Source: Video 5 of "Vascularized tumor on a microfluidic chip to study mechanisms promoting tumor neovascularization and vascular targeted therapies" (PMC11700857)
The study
The authors co-culture human umbilical vein endothelial cells (RFP-labelled) with spheroids of patient-derived metastatic renal cell carcinoma (mRCC, JHRCC62A) in collagen I on a perfused chip with two parallel 100 µm channels, to study tumor vessel formation and test therapies.

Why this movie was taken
Fluorescein (green), a small fluorescent molecule, models a non-targeted drug. It was perfused in medium (0.001 g/mL, 1 µL/min) through the lower channel for 120 min; that channel was then closed and the upper one opened with fluorescein-free medium. This is the wash-out movie, on a day 5 chip, by spinning disc confocal. The caption lists endothelial cells red and spheroid grey, but the sample frames show only green. Single panel; printed clock 90 to 128 min, apparently one frame per min. The text places the switch at 120 min, so how the clock relates to it is unsure. No scale bar in the frames.

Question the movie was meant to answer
How does the fluorescein signal in the spheroid and the surrounding matrix behave over time around the change to fluorescein-free medium?

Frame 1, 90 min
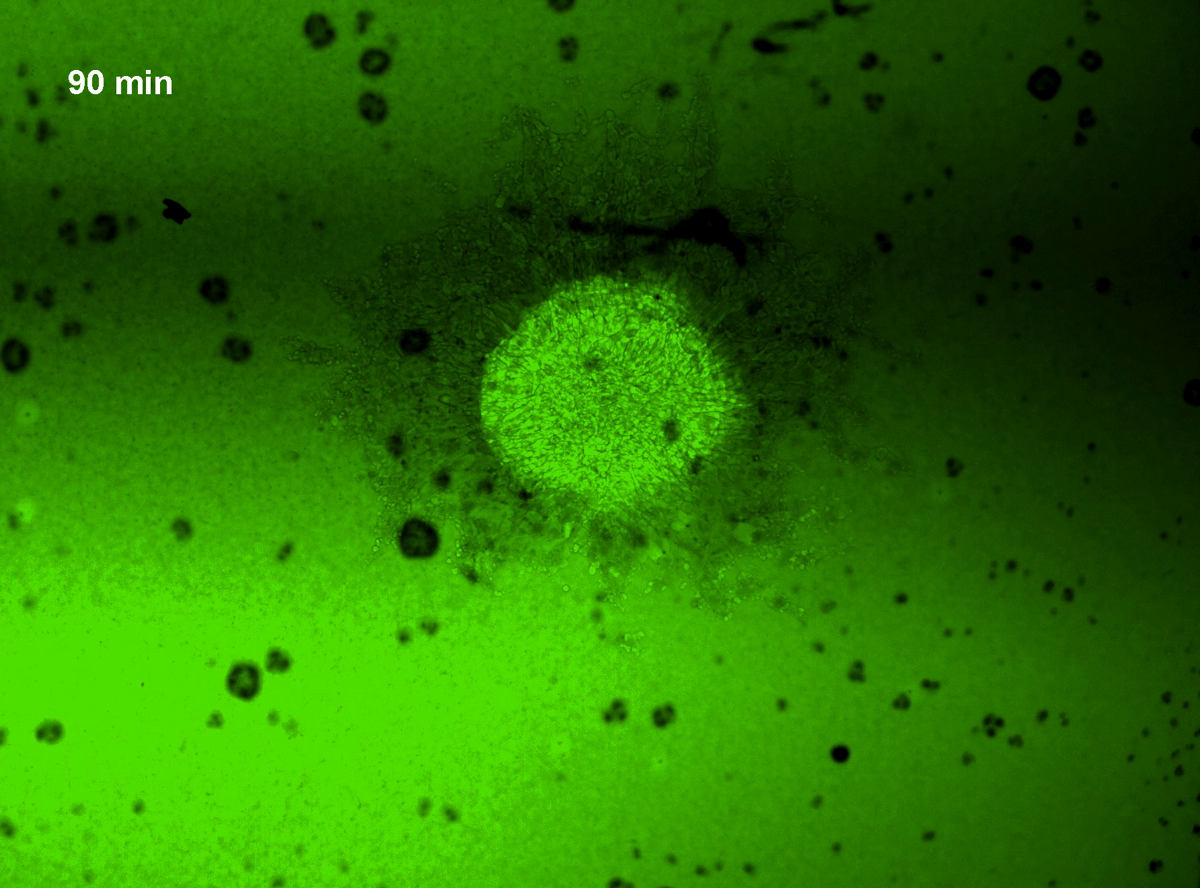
A spheroid of patient-derived metastatic renal carcinoma cells sits in collagen I, fed by perfused channels lined by or connected to endothelial cells, which this view does not show. With few barriers in the gel, a small molecule such as fluorescein should leave the perfused lumen and spread by diffusion and interstitial flow, then enter the tumor between or into its cells. The experiment asks how this stand-in for a non-targeted drug leaves tumor and matrix once dye-free medium arrives from the opposite channel.

At 90 min the matrix is brightest on the lower flank, near saturation and on the side where dye first entered in the companion loading movie. It is darkest in a band along the spheroid's upper side and brightens again beyond it. The loading movie of this spheroid, which ends dye-filled at 88 min, lacks this band, so a sink has probably just opened there and wash-out has begun. The compact core outshines the gel beside it, especially toward the band. The spheroid gave no visible signal before dye arrived and filled more slowly than the gel, so its brightness is mostly dye that lags behind a gel already losing it; binding or uptake could add to this. The ragged fringe of cells, probably invading the collagen, is darker than the core, through lower dye content or because the gel around it is already depleted.

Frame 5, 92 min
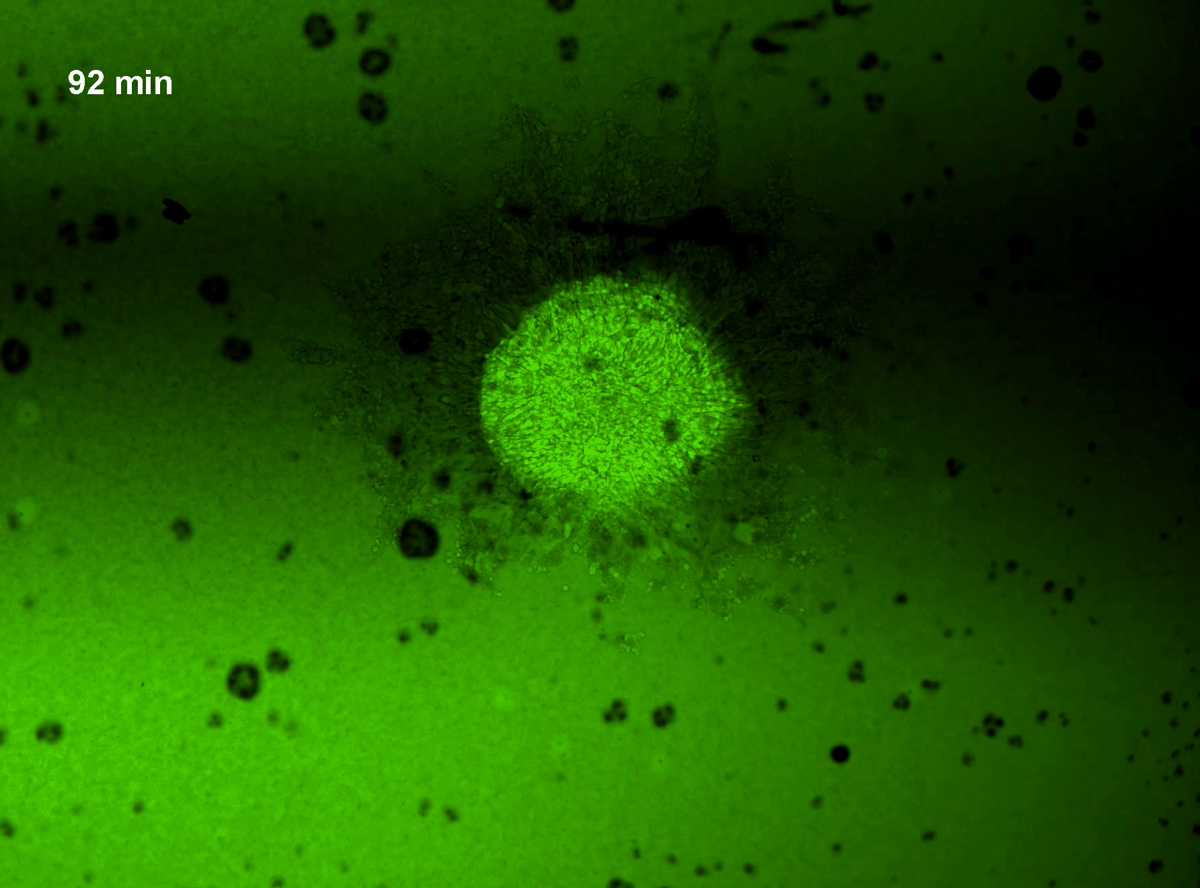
The matrix keeps losing fluorescein within about two to four minutes of losing its supply: the companion movie leaves this gel dye-filled at 88 min on the same clock, so the change of medium probably fell between 88 and 90 min. The collagen dims at each one-minute step, its saturated patch disappears, and the darkest zone beside the tumor's upper side spreads. The remaining dye peak lies farther from the spheroid, on the lower flank, as expected if dye-free medium enters from the opposite channel. Small molecules diffuse a few hundred micrometers through collagen in minutes, so diffusion could explain this pace, although interstitial flow may be pushing the dye front back.

The tumor's center barely dims meanwhile, so its contrast with the gel rises, but the rim facing the dark zone already loses about a seventh of its signal. A lamp drop or uniform bleaching would probably have dimmed center and gel alike. Binding, uptake into cells or slow escape through packed tissue could retain dye in the interior. Near-saturated display could hide a small loss there, but the spheroid showed no visible signal before loading, so autofluorescence should contribute little. The invasive fringe darkens roughly with the matrix, suggesting little retention there.

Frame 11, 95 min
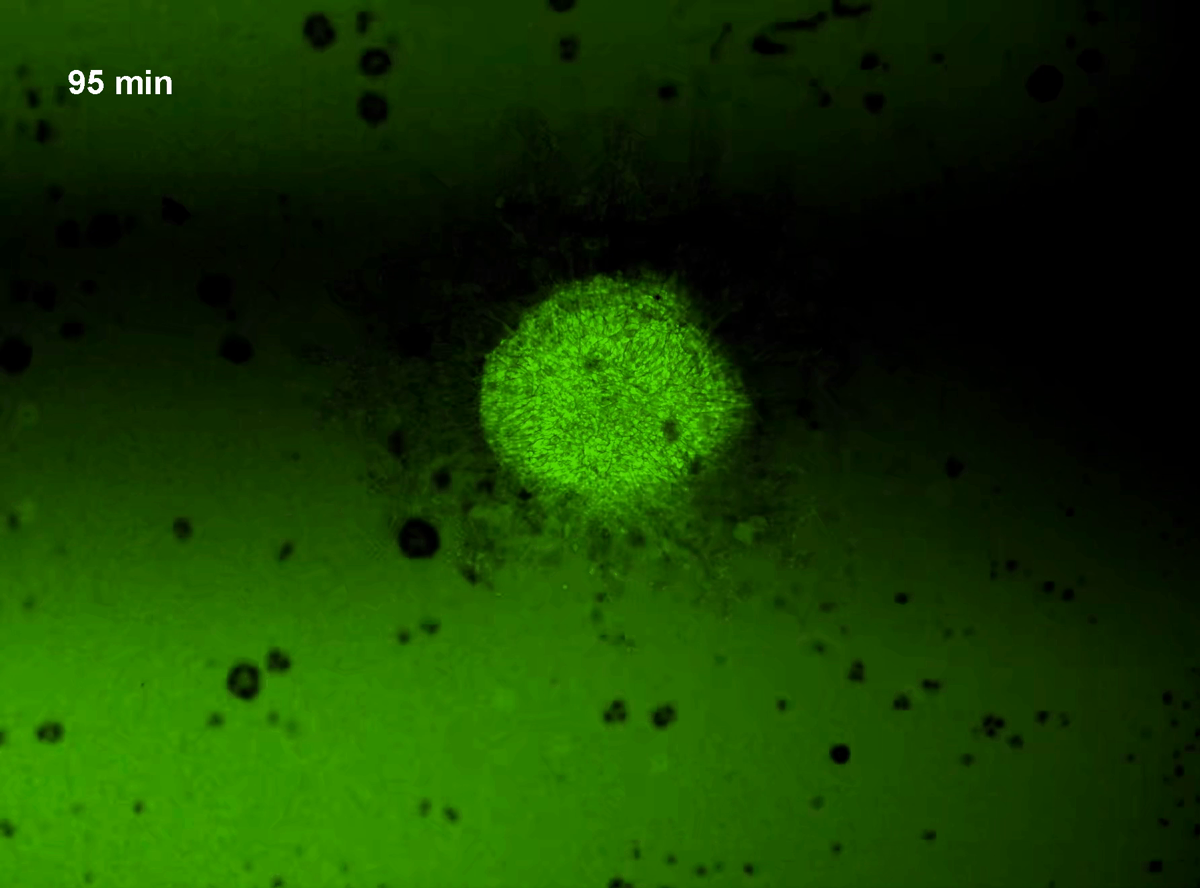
The collagen keeps giving up fluorescein, and the deepening dark band just above the tumor strengthens the case for a sink there. The darkest gel lies along the spheroid's upper side, with dimmer but persistent dye beyond it as well as the main reservoir on the lower flank. The opened channel probably runs near this band and draws dye from both sides. The cleared zone widens toward one end, perhaps where fresh medium enters before picking up dye downstream, though uneven interstitial flow could do the same.

The tumor now loses dye from the outside in. Its interior dims by only several percent over these three minutes, while the rim facing the band loses about a fifth. Release starting at the edge next to the sink fits exchangeable dye that must cross packed tissue, rather than a fixed autofluorescent signal. Beside the band, the upper invasive fringe has nearly faded into the gel, and the dark strand there lost its outline, as expected of a dye-excluding structure. The lower fringe still lies in dye-filled collagen.

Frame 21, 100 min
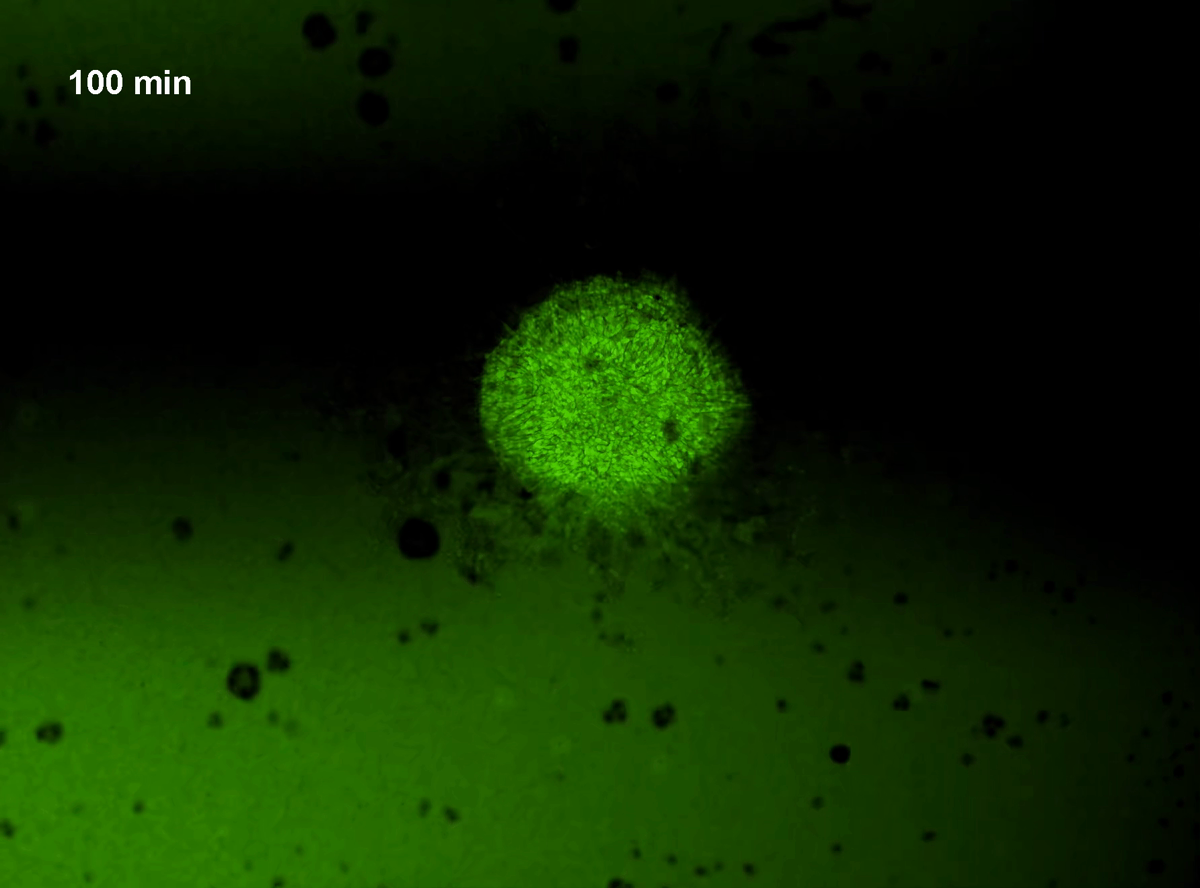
The matrix next to the tumor is clearing fastest, so the sink is strengthening its hold. The band above the spheroid has become an uninterrupted dark strip across the field and now wraps around the tumor's upper half, though the display floor may hide residual dye. Dye beyond it and on the lower flank keeps receding from both edges. This supports a dye-free channel near the band, with diffusion, perhaps aided by interstitial flow, feeding dye into it.

The tumor core loses about a tenth of its signal over these five minutes, and its upper part loses nearly twice the fraction that its lower part does, yet it stays bright beside nearly dark gel. Signal held this long against such a steep outward gradient favors binding, cellular uptake or slow escape over rapid equilibration. In the companion movie this spheroid also needed tens of minutes to fill, so exchange is slow in both directions. Bleaching could explain some of the loss, but not readily its uneven pattern.

The upper invasive fringe has vanished into dark gel, but some patches and strands in the lower fringe look brighter than the collagen around them. Some invading cells may therefore retain a little dye, qualifying my earlier suggestion of little retention there.

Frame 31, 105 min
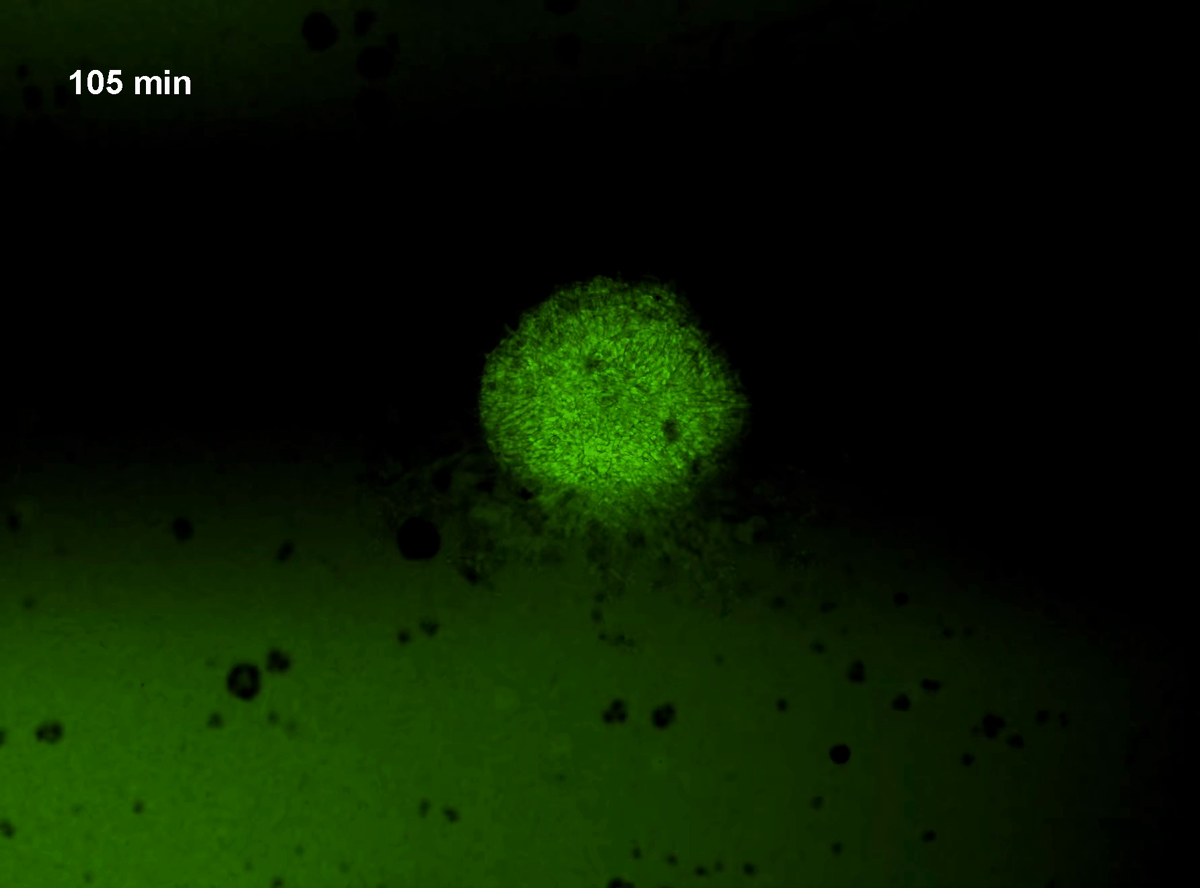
The tumor core is now visibly giving up fluorescein, mostly from the side facing the sink. Its upper half has become dimmer and patchy while its lower pole stays brightest, so the core now carries a clear gradient in the same direction as the matrix. Dye probably escapes fastest where the tumor borders cleared collagen and more slowly where dye-filled gel still reduces the outward gradient. Uniform bleaching or constant autofluorescence would not easily produce this asymmetry, so much of the core signal is probably exchangeable dye, although glow from dye above or below the focal plane could contribute.

The cleared matrix now reaches down both flanks of the tumor, and the remnant beyond the band has shrunk toward the same dye-rich end as the main reservoir, where it persists faintly. The lower reservoir fades more slowly, probably because it is larger and farther from the sink. In the lower fringe, patches still outshine the nearby gel, supporting some retention by invading cells.

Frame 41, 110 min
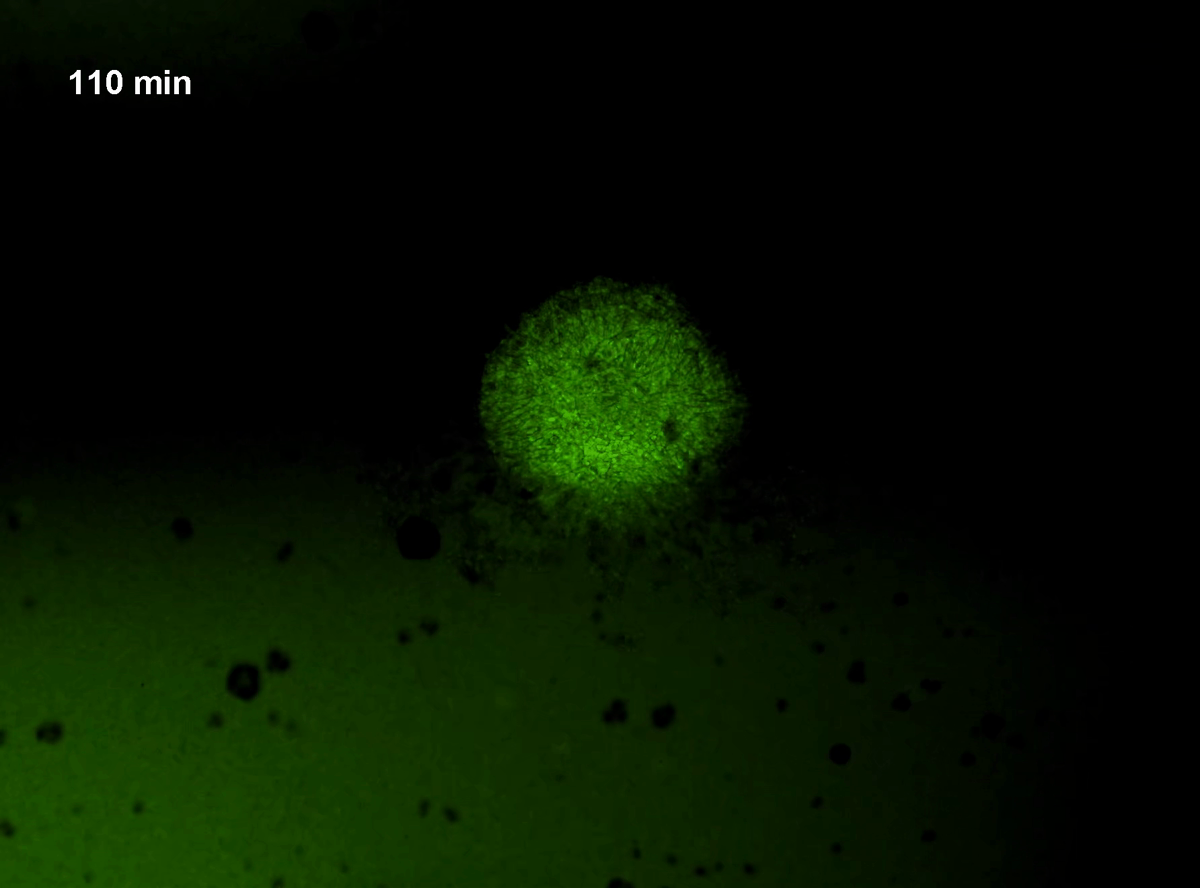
The tumor keeps leaking fluorescein slowly, while the collagen's wash-out now changes pattern. Through 109 min, the dye front on the lower flank retreats steadily from the spheroid. By 110 min its upper edge has moved partway back toward the tumor, by about a quarter of a spheroid diameter on the more dye-rich side, and the gradient there is shallower, though the reservoir is dimmer overall and its far end keeps clearing. Diffusion alone should not reverse a front within a minute. A drop or change in interstitial flow from the opened channel could let dye spread back, so flow probably helped hold the front away earlier. The companion loading movie of this chip also shows dye retreating and returning, so its transport is not steady, although here the reversal rests on one time step. Dark bodies in the gel keep their place and sharpness, so a focus shift is unlikely.

The core dims further, by nearly a fifth since 105 min, and its lower pole stays brightest, which again fits slow release of exchangeable dye. Patches in the lower fringe also fade but still show against the gel, consistent with modest retention by invading cells.

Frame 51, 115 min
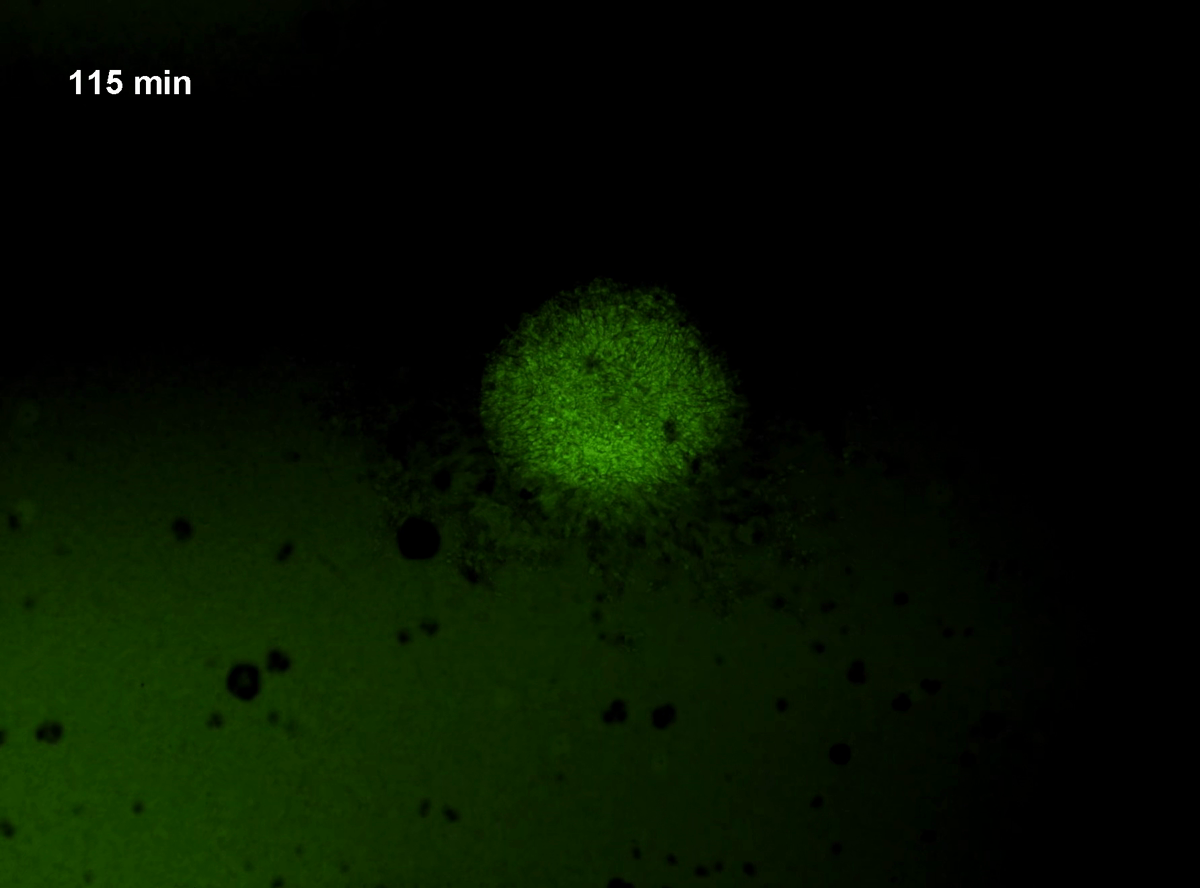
The collagen is now redistributing fluorescein back toward the tumor as well as losing it. The reversal seen at 110 min continues: dye re-enters cleared gel on both lower flanks, regaining about half a spheroid diameter on the dye-rich side, advancing quickly until about 112 min and then slowing. The reservoir's brightest part dims meanwhile, so the gradient flattens. This decelerating spread fits diffusion after an opposing interstitial flow weakened, though weak flow toward the tumor could contribute; the flow itself is not visible. The band above the tumor stays dark, so the sink probably still works.

The tumor core keeps dimming throughout, lower pole included, and its sink-facing part still loses the larger fraction, so its internal gradient persists. It thus shows no detectable reloading from the returning dye, which remains faint beside it. In the lower fringe, dark cell outlines reappear as dye fills the gel around them, suggesting that many invading cells take up little dye over minutes, despite scattered brighter specks.

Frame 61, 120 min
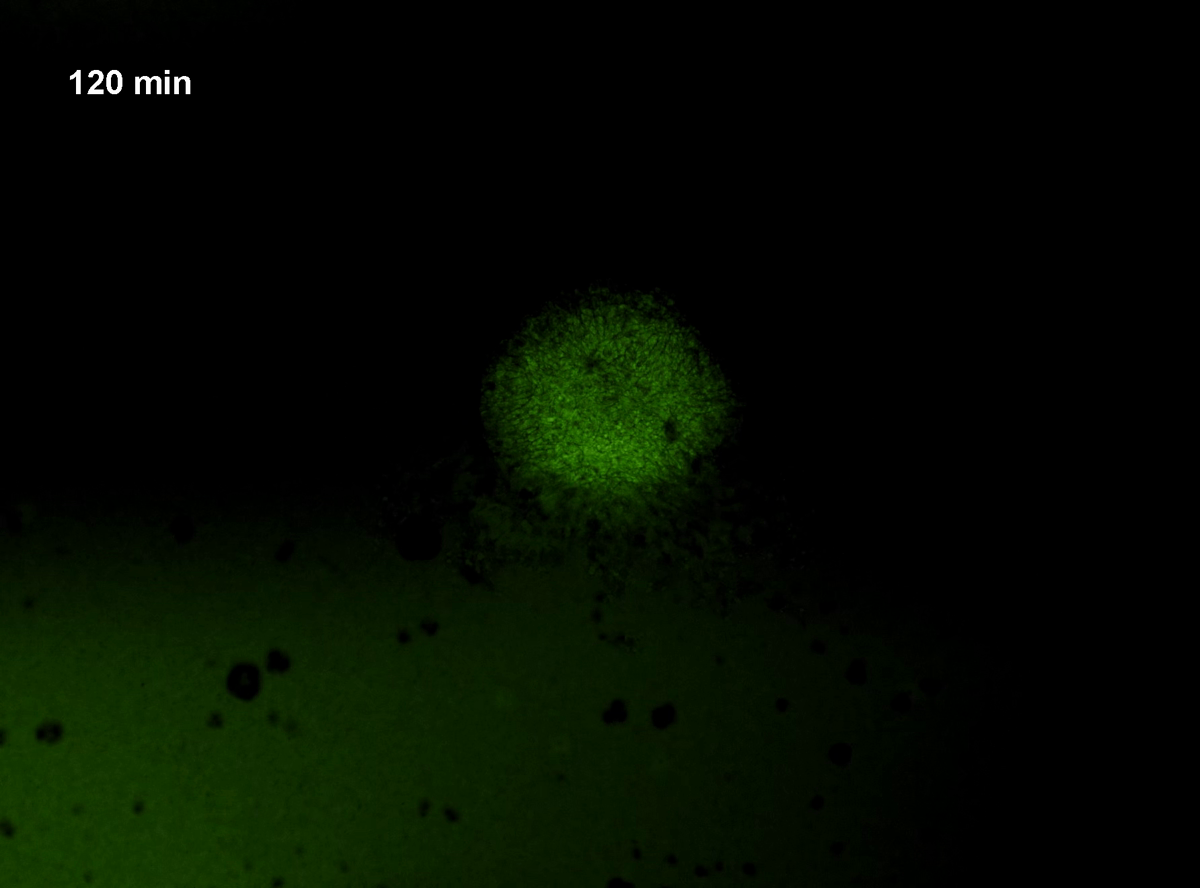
The gel has resumed clearing, and the pause now looks like a temporary loss of opposing interstitial flow. The dye front holds nearly still until 117 min, then retreats from the tumor at each step from 118 to 120 min on both lower flanks. By 120 min the whole of the earlier return is undone on the dye-rich side, and the dye-poor side is clearer than before it. The deeper reservoir dims much less, so the gradient at its edge steepens again. Diffusion alone should blur such an edge, so renewed flow of dye-free medium from the opened channel is probably pushing dye back. A pump fluctuation or a transient blockage could explain the stop and restart, but neither is visible.

The tumor core keeps dimming without the matrix's reversal, and its upper edge fades first. Slow release within the tumor, from binding sites, cells or tight intercellular spaces, therefore probably limits wash-out of its interior; bleaching may contribute. Its lower rim, however, loses signal faster once the adjoining gel clears, so transport outside probably still sets the pace at the surface, though glow from the gel could exaggerate this. In the lower fringe, dark cell outlines lose contrast as the gel clears, while a few patches stay faintly brighter.

